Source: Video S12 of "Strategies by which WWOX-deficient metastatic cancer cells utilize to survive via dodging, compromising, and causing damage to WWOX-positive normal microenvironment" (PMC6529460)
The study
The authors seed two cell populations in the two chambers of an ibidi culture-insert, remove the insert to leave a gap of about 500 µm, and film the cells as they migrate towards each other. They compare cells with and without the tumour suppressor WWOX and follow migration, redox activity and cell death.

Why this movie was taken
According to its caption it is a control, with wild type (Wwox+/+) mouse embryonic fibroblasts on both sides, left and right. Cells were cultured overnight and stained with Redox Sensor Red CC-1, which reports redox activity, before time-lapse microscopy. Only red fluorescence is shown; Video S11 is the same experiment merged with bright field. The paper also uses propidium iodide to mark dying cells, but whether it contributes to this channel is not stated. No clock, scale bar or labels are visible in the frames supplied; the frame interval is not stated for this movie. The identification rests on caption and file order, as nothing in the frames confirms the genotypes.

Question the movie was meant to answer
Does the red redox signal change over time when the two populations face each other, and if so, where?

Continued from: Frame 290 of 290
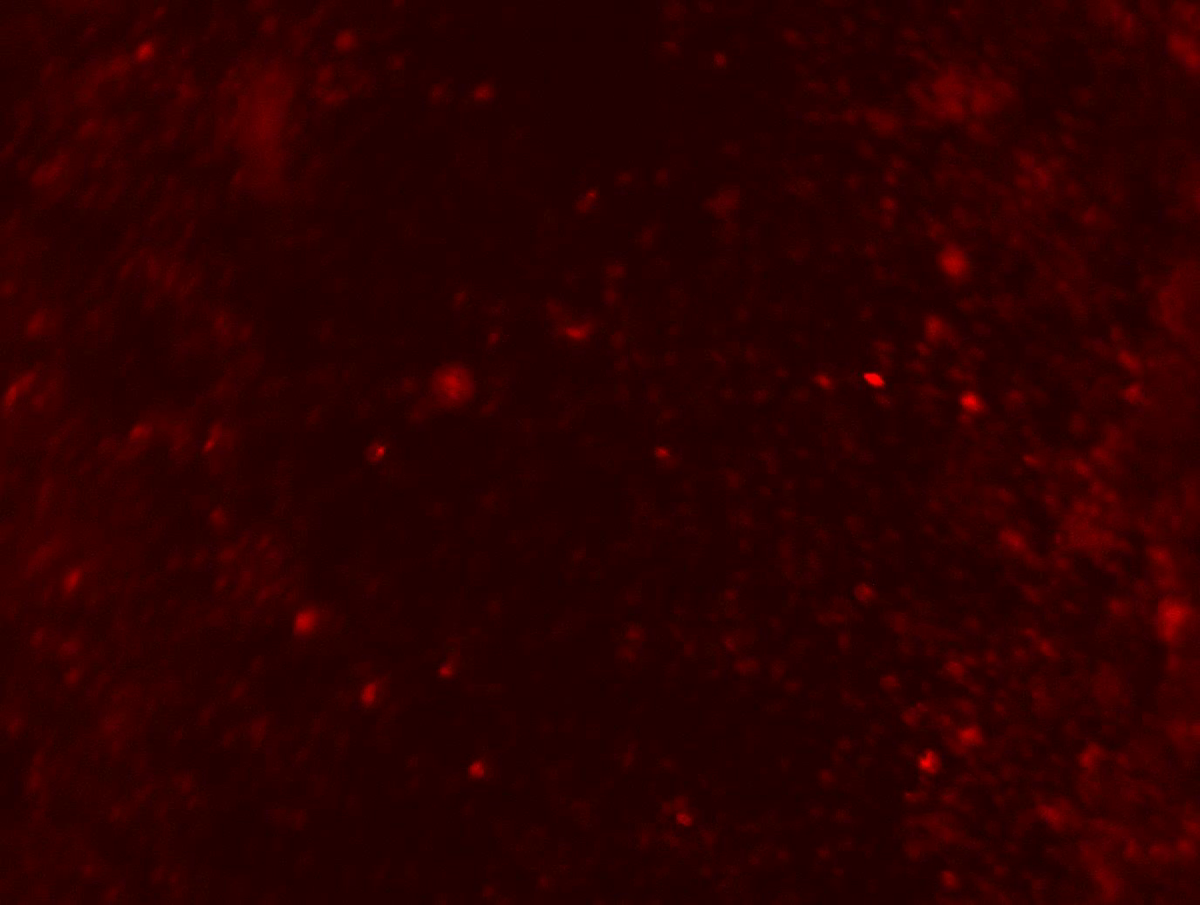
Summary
Fibroblasts facing free space crawl in, presumably by lamellipodial protrusion and adhesion turnover, while Redox Sensor Red CC-1 fluoresces once oxidised inside them. Times are frame numbers, as the interval is not stated here; most sister movies used 10 minutes. Cell shapes come from the matching bright-field version (Video S11).

In frames 1–23 the fronts barely moved, apart from a notch in the first border that filled as cells flattened. The first sheet lost about two thirds of its signal over background. The facing sheet, present but undetectable at first, appeared by frame 6 at all depths and levelled off by about frame 20. A haze crossed the gap from the loaded side at frames 3–6, so released dye probably reached the facing cells. Focus stayed steady.

By frame 60 both sheets were invading, and from then each contributed about equally to closure. Flat, dim cells led, and cells divided in both sheets, including at the fronts (frames 31–34, 134–138). By frame 275 the sheets adjoined except at the top. A few cells broke into blebs, probably dying, on both sides (frames 13, 244, 283).

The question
Mostly answered. The redox signal changes over time, but not at the facing edges. Early, it falls across the first sheet and rises across the facing one (frames 1–23). From about frame 40 the first sheet's mean signal over background is nearly flat, and the facing sheet's rises by roughly a third to two fifths by frames 171–205, then plateaus. Later bright spots are scattered; many are shrunken or refractile bodies, others large or rounded cells. No continuous bright band forms at either front during approach or where the sheets adjoin (frames 275–290). For comparison, the brighter sheet of the knockout versus wild-type experiment (Video S10) starts visible and rises about fourfold by frame 60, then further, although display settings may differ. This agrees with the authors' caption of little or no induced redox activity, less clearly with its claim of no apoptosis. The movie cannot say whether the changes are oxidation: dye load, bleaching, thickness and possible propidium iodide are not separated. Contact comes so late that a slower response would be missed, and the genotypes rest on the caption.

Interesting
1. One side seems to light up with dye that came from the other (frames 3–20). I am confident of the order, moderately of the cause. Staining only one chamber, then washing or exchanging medium, would test it; a genetically encoded ratiometric sensor such as roGFP2-Orp1 cannot be passed between cells in this way.

2. A large cell at the first front cleaves into three (frame 88), two parts appear to merge again (frames 96–97), and the result crawls, rounds for some 35 frames without dividing, respreads and rounds again (frames 104–290). This suggests a polyploid cell with failed divisions. I am confident of the shapes and moderately of continuity, but ploidy is a guess. Labelled chromatin and membrane would test it.

3. Rounding does not always brighten. A large cell more than doubled its peak signal while rounding (frames 19–21), yet a dividing cell with a visible plate was no brighter than its sheet (frames 27–31). Thickness alone therefore does not set brightness; dye load or oxidation differs between cells. A volume dye would separate these. A broad patch at the first border, a rigid-edged plate in bright field that never moves, may simply be folded cells or matrix holding dye.

